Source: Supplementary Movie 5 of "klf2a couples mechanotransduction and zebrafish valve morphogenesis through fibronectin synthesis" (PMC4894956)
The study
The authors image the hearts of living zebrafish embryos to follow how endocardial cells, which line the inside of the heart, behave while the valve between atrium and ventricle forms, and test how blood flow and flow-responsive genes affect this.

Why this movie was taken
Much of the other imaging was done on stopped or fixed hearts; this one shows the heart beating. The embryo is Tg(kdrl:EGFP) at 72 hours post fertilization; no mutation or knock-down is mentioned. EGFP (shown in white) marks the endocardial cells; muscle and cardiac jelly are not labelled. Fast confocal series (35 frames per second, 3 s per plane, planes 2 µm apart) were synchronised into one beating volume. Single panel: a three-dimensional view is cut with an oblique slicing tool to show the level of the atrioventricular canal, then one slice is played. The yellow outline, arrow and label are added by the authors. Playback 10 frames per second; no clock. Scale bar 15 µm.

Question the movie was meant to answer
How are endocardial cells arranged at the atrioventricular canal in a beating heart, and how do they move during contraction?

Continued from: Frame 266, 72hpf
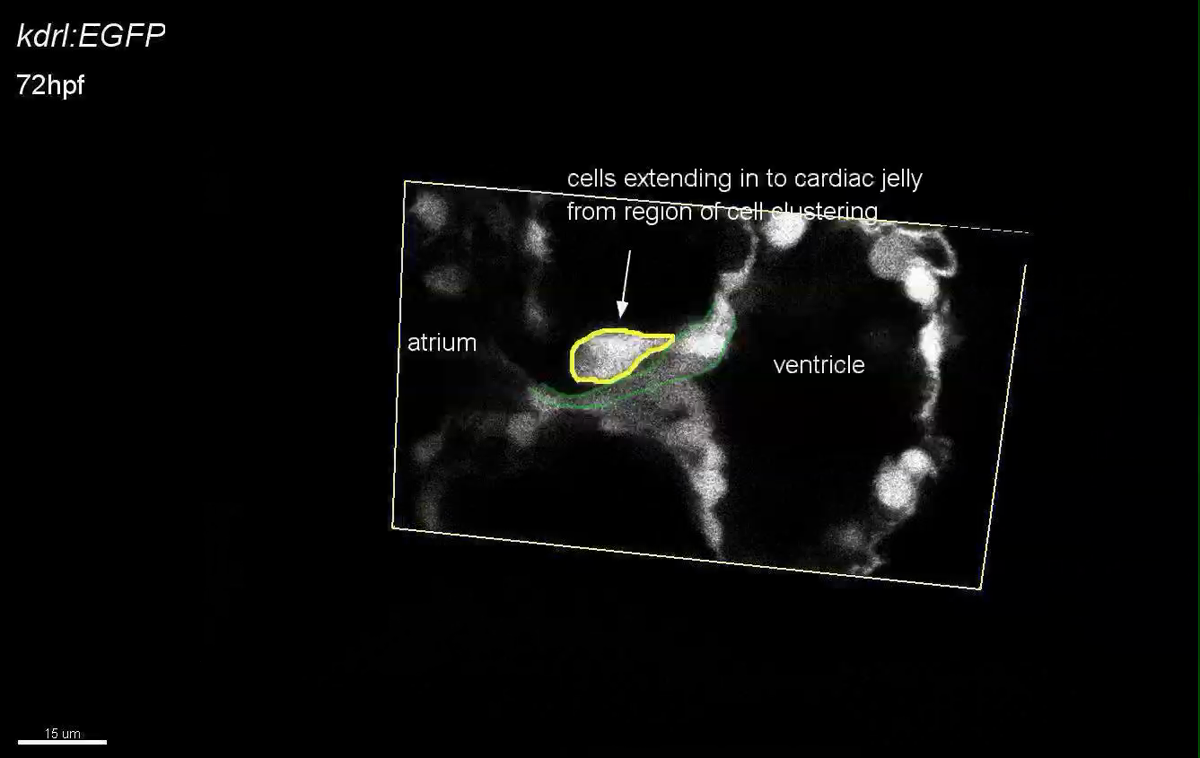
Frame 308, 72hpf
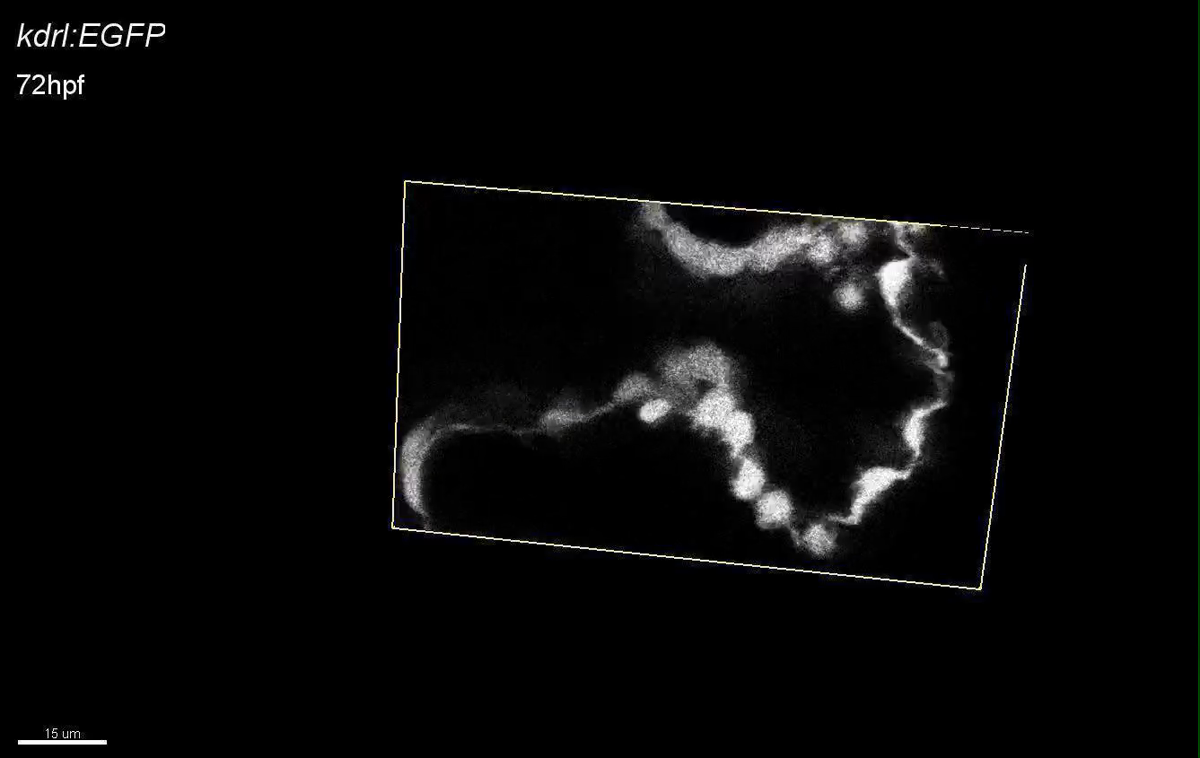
The heart is beating again in this section, and the canal now clearly works as a valve: it finishes a closed phase, opens, closes and opens again. The superior and inferior linings, pressed together while the section was held, part along a dark channel running from atrium to ventricle. It first shows as a thin slit, then reaches about 10–12 µm, and by about the same amount at both openings. The dim waist was therefore apposed linings, not fused tissue. The canal is clearly open in only about a quarter of each cycle.

Opening follows the end of ventricular contraction, and the ventricular wall moves outward as the channel widens, while the atrial lining is drawn into a thin, sparsely beaded sheet. That suggests a full atrium emptying into a relaxing ventricle, although flow is unlabelled. Closure comes with the ventricle larger.

The two sides deform differently. As the linings part, the superior protruding body settles against the lining. At full opening that lining is a thick, smooth band bowing into the lumen, its atrial end cut off by the section's edge, and the body cannot be distinguished. It reappears with its stalk as the canal closes, so it may flatten against the band, leave the plane or be carried beyond the edge. The inferior lining stays a compact cluster at the ventricular corner, with a small body on its jelly side that may also begin a second layer.

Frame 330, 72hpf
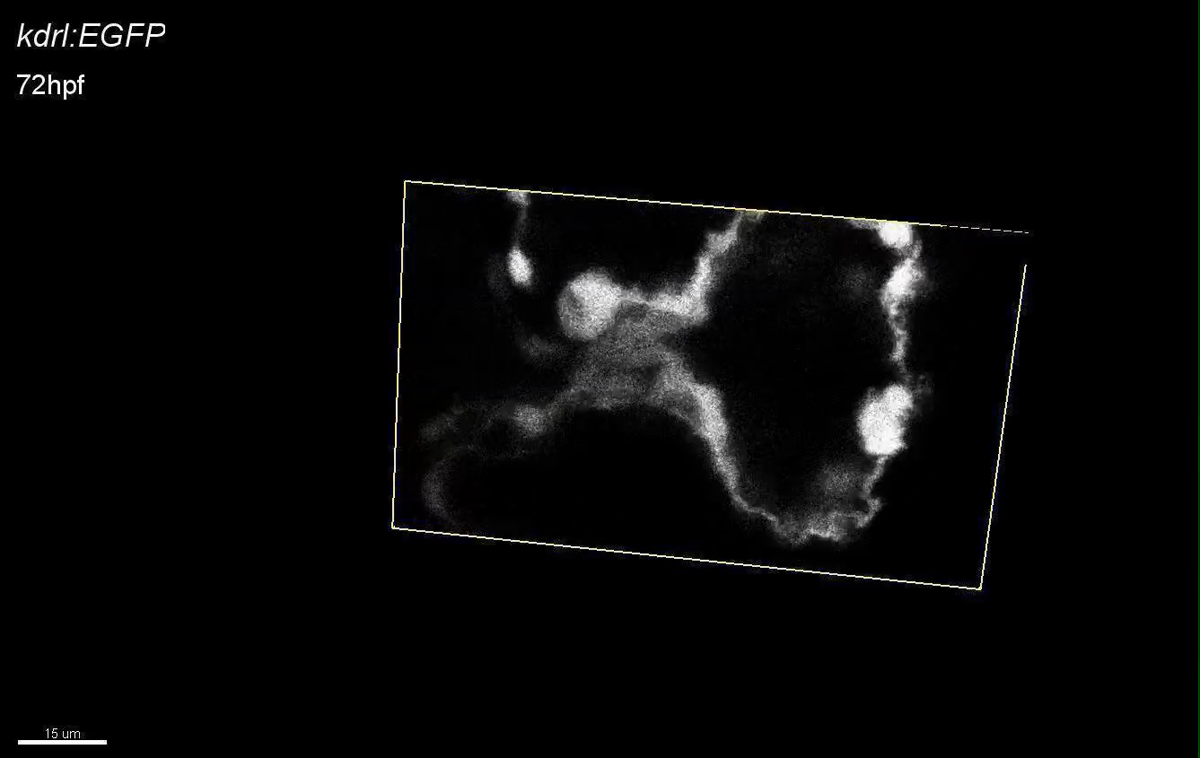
The canal runs a full valve cycle: it closes, stays sealed through ventricular contraction, reopens to about 10 µm, closes again and is still sealed as the next contraction proceeds. Each closure comes late in filling. Opposing linings first touch over a short stretch near the atrial side, leaving a notch open to the ventricle; contact then spreads to the ventricular corner, about 18 µm in all. It persists while the outer ventricular wall draws in about 7 µm and the lower end, which had passed beyond the section, returns into it. Late in contraction a notch reappears at the ventricular end, and the linings then part along a thin slit through the whole contact.

The protruding superior cell or cells cycle with this. While the canal is sealed, a rounded body extends on its stalk into the jelly. As the linings part it settles against them; at full opening the superior lining is a smooth band, cut off by the section's edge at its atrial end, and the body cannot be distinguished. As closure begins, small bodies appear at that end of the band, then the rounded body and stalk. Flattening against the band and passing out of view both remain possible. The same form returns in successive beats whose frames are not exact copies, suggesting that jelly and lining deform elastically. Sealing here seems to come from whole canal walls pressing together, with no free leaflet distinguishable.

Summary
The endocardium is a thin living lining that beating muscle, unlabelled here, deforms every cycle. The only clock reads 72 hpf, so events are given by order in the movie. In the opening beats, the ventricular free end moves about 15–16 µm toward and away from the canal. Atrial cells spread as the ventricle contracts and crowd as it fills, keeping their neighbours, so this is deformation and not migration. The heart is then held partway through ventricular contraction while the view turns, so changes there reveal depth and not motion.

The clean section shows a thin ventricular lining with bulging cell bodies, and superior and inferior canal linings pressed together. One or more superior cells extend into the presumed jelly, probably starting the leaflet's second layer. The single section is first held with the ventricle nearly full and the canal just closed. When it beats at the end, the canal opens three times to about 10–12 µm, closes late in ventricular filling along about 18 µm, stays sealed through ventricular contraction, and parts at its end. It is clearly open for only about a quarter of the cycle. Openings recur every 13 frames; if every recorded frame is shown, that is about 0.37 s per beat. Flow itself is never visible.

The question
The movie answers partly. Arrangement is clearest in the outlined, nearly face-on section (third frame above) and the single optical section (fifth). Endocardial cells form two opposing canal linings, with a rounded superior body on a stalk extending toward the atrium on the jelly side. Cell number and complete layering remain unresolved. The whole-volume frames (first and fourth) hide this through overlap.

Movement is clear in the final played section, not among the frames above: the linings part, meet and stay pressed through ventricular contraction. The superior protrusion stands out on its stalk while they are closed and cannot be distinguished at full opening. Successive beats look alike without being exact copies, so the cycle repeats, but three or so beats of one embryo cannot show how much it varies.

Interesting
1. The superior protrusion extends into the jelly while the canal is sealed, settles against the lining as it parts, and is indistinguishable at full opening. Cells building the second layer may therefore be repeatedly strained. I am fairly sure of the cycle, but not whether the body flattens, leaves the plane or passes beyond the section's edge. Mosaic membrane and nuclear labels, tracked in unsynchronised fast volumes, would test this; stopping the heart would test whether beating shapes the protrusion.

2. Closure starts near the atrial side and spreads toward the ventricle, by whole walls pressing together, in every closure seen. Canal muscle squeezing before free leaflets exist could explain it; in other embryos superior leaflets can already separate from the wall at about this age (PMC8794269). The order is fairly certain in this plane, the cause a guess. Imaging muscle, calcium and blood cells together would test it.

3. The superior lining has a long stalked protrusion, the inferior only a small jelly-side body. This fits other zebrafish work, in which the superior valve forms earlier than the inferior (PMC8794269), but plane choice could mislead here, so confidence from this movie alone is low. Sectioning many embryos from 56 to 96 hpf, with local flow and klf2a reporter measurements, would test what sets the difference.

